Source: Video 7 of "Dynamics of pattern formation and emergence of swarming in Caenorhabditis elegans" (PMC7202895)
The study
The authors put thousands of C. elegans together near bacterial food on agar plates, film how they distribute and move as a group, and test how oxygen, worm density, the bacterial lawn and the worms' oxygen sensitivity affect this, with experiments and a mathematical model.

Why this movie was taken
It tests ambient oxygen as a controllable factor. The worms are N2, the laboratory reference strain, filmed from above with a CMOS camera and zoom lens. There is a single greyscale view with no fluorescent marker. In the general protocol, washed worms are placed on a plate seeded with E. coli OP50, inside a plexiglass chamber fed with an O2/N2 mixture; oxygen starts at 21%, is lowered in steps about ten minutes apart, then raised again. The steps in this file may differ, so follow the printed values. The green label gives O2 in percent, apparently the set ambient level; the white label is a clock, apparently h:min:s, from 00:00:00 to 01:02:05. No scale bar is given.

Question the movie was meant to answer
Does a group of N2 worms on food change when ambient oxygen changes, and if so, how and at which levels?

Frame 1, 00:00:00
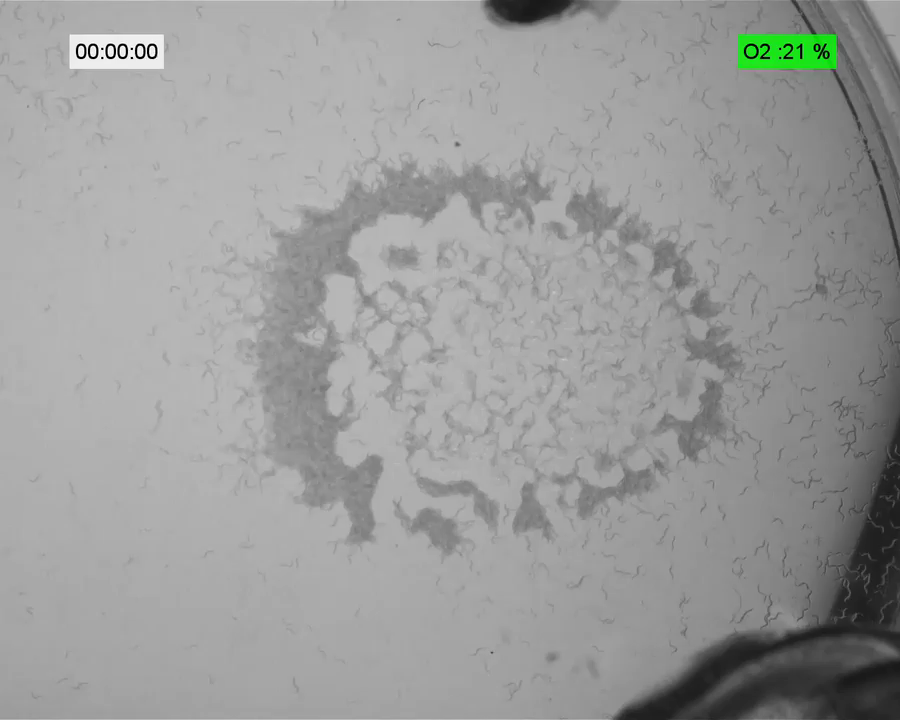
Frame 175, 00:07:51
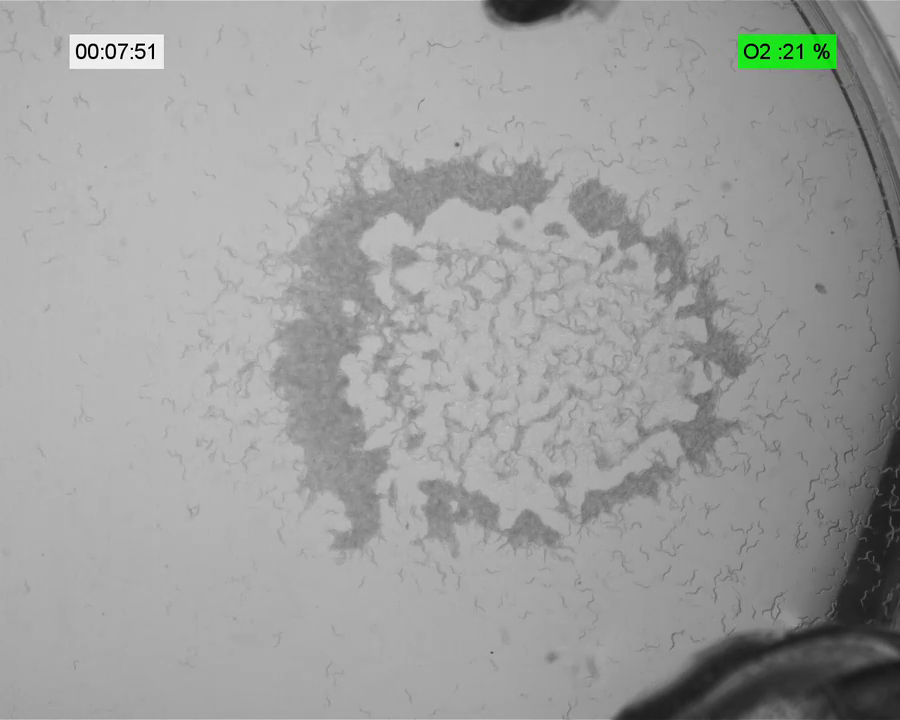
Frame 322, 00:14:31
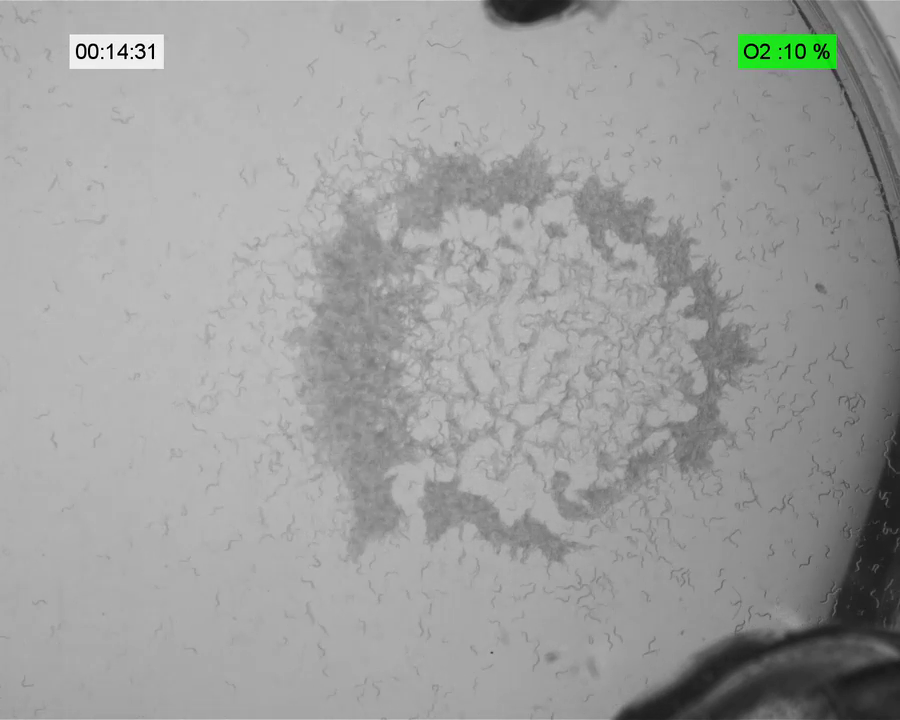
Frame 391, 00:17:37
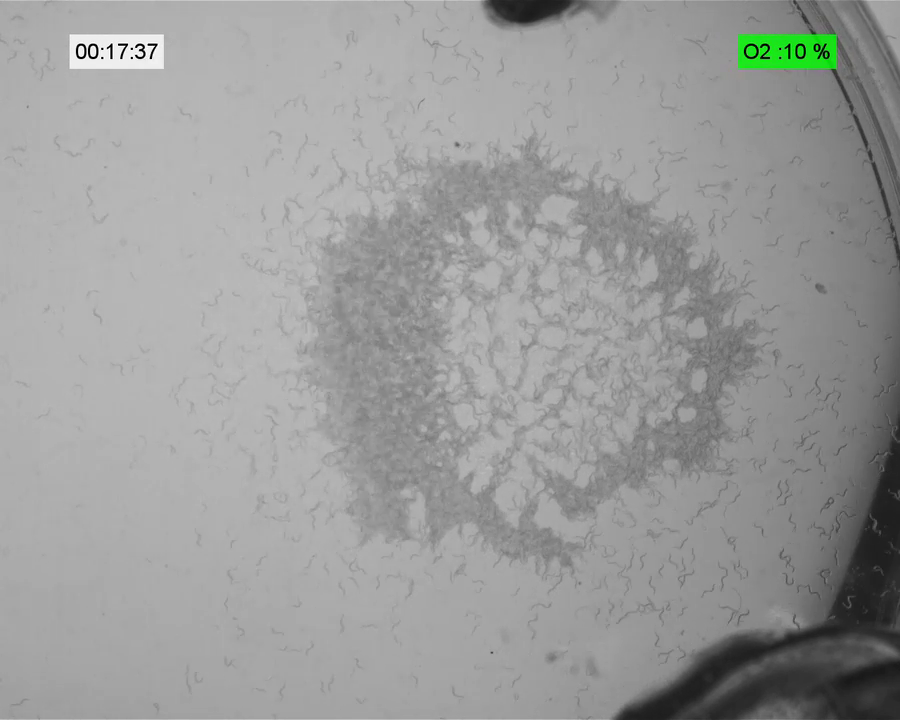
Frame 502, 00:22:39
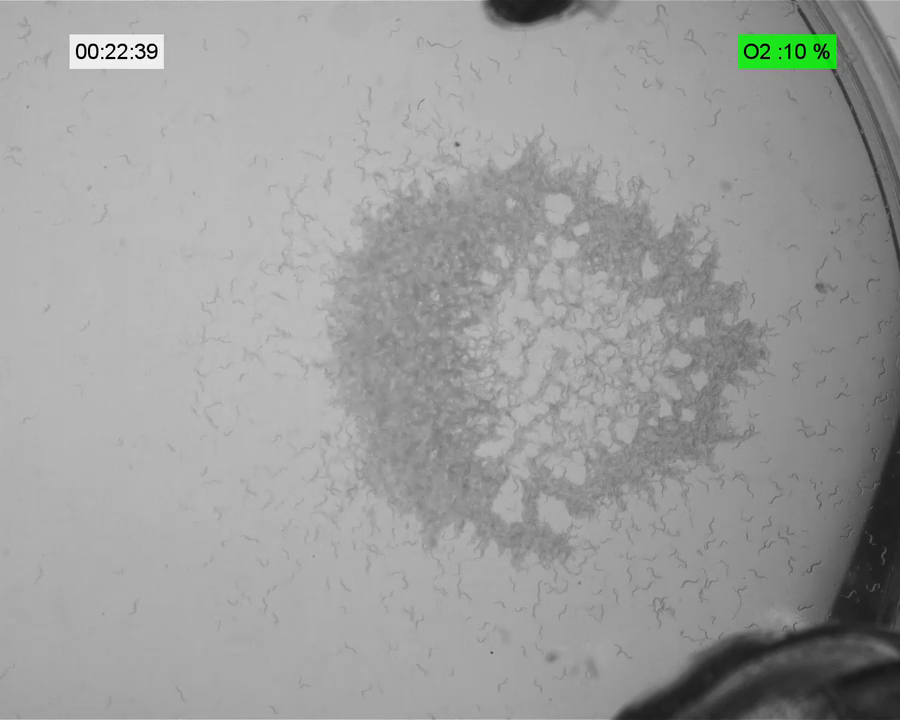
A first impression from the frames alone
The re-formed rim appears about where the old trailing edge would have been had it never stopped drifting. Seen: the broad flank's outer edge moves inward slowly and fairly steadily from 21% through 6%. It is lost as a sharp edge during dispersal at 1%, and a new sharp boundary appears on the same side around frames 1230-1257. Read roughly from the contact sheets, the new boundary lies close to a straight-line extrapolation of the earlier drift, then keeps moving the same way. Inference: a mark in the substrate, most simply the edge of remaining bacteria, kept receding while the crowd was dispersed, and worms found it again when they settled. This would separate a food memory that sets position from an oxygen effect that sets movement. A secreted cue or coincidence remains possible.

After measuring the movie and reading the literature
Regrown worm-swarm rim misses the predicted line
After very low oxygen scattered one feeding worm swarm and oxygen was partly restored, a dense rear rim regrew ahead of the old edge but short of where steady drift would have put it, so the claimed uninterrupted drift is not shown.

The straight-line claim fails its own test, and the key inference could not be verified: bacteria are not labelled, and there is one event in one movie.

A swarm of N2 worms eats across a lawn and leaves depleted ground behind. The first reader saw that, after 1% oxygen scattered the crowd, a new rear rim appeared about where the old edge would have been had it never stopped.

The rim is real, on the same side, and moves the same way. But the earlier drift was uneven, 1.7 to 3.8 px/min across oxygen levels, and its straight-line continuation predicts 446 px at frame 1240 where the edge is at 412: a miss of 38+/-9 px, still 26+/-6 px at frame 1372, or 8-11 min of drift. The rim does lie ahead of a frozen edge (370 px), and some bands and curved fits come closer. Yet hindcasts only nine minutes ahead err by up to 17 px, so such nearness is weak evidence. Afterwards the edge moves faster than before and the ring also closes from right, top and bottom.

Did a boundary persist during 1%? One density measure put a stationary step near 413 px, another a rising edge. Background is uneven there, and a measure in which static background cancels found no stable boundary until the last minute of 1%. Persistence, and any recession meanwhile, is therefore not shown.

A depleted-food edge remains the likeliest reason for the rim's position. The paper's speeds show N2 fast on and off food at 1%, but slow on food and fast off it near 7%, so food should sort worms again at 6%. Worms behind the new boundary did move while those ahead stood still, at matched image contrast, and GFP shows other swarms have bacteria-poor rears. Against this, the still zone reached about 130 px beyond the original ring at the right and over 100 px at top and bottom, and the dense crowd late in the first 6% had been moving. Crowding and local oxygen could explain much of the pattern.

None of five other movies repeats the experiment; fresh lawns in Video 5 show no one-sided rim (0 of 3 N2 panels by eye). The source figures show this plate down to 1% but not its recovery. Ding et al. already describe clusters that disperse and re-form according to local food depletion. What is left is a modest single case. GFP-labelled OP50 through the 1% step, repeated on several plates, would decide it.

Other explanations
(a) Original strong form, mark kept receding at the old rate while the crowd was dispersed: about 7%. For: edge did advance between 757 and 1240; half-plateau edge rises during 1%. Against: -38+/-9 px miss, unsteady earlier and different later speed.
(b) Crowding and local oxygen alone, dense remaining core seeds the rim: about 30%. For: same 6%, dense crowd moving but thin crowd still; ring closes on all sides; no stable boundary during most of 1%. Against: behind/ahead motion contrast at matched patch contrast, although patch contrast is only a proxy for density.
(c) Secreted cue, fluid film or tracks: about 10%; no test here separates it from food.
(d) Artefact: about 3% for the rim itself, which is plain in raw frames. The apparent step during 1% is less safe because of uneven background.

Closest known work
PMC7202895 (source, opened): same movie, randomisation at 1%, rear food depletion, on/off-food speeds; no rear-edge measurement through recovery.
PMC6522220 (Ding et al. 2019, opened in passages), nearest other: npr-1 clusters move with local food depletion and disperse and re-form elsewhere on crossing their old path; its model has worms speed up where food is gone. Same principle of food history; differs in strain and no O2-driven dispersal. Left as new: only that, in one N2 swarm, the rear rim re-forms ahead of its former position after a 1% O2 episode.
PMC10077061 (opened in passages): N2 leave food at 1% and 3% O2 over hours; no collective edge.
PMC12665682 (2025 review, opened in passages): no such re-formation in the passages read.

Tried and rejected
My own first reading, that a faint edge survives and stalls through 1%: withdrawn after the background-cancelling test. Absolute-threshold edges: biased when the crowd thins, failed in many bands at frames 1219-1258. Rows 460-540: broken early edge, poor fits. The 3% slope (3.96 px/min): unreliable, estimate jumps from ~352 to ~392. Motion correlation as a food map: rejected, it varies with crowding. Raw-intensity step during 1% (5.7/5.4 vs 1.8-3.3): not decisive, since fixed illumination is included.

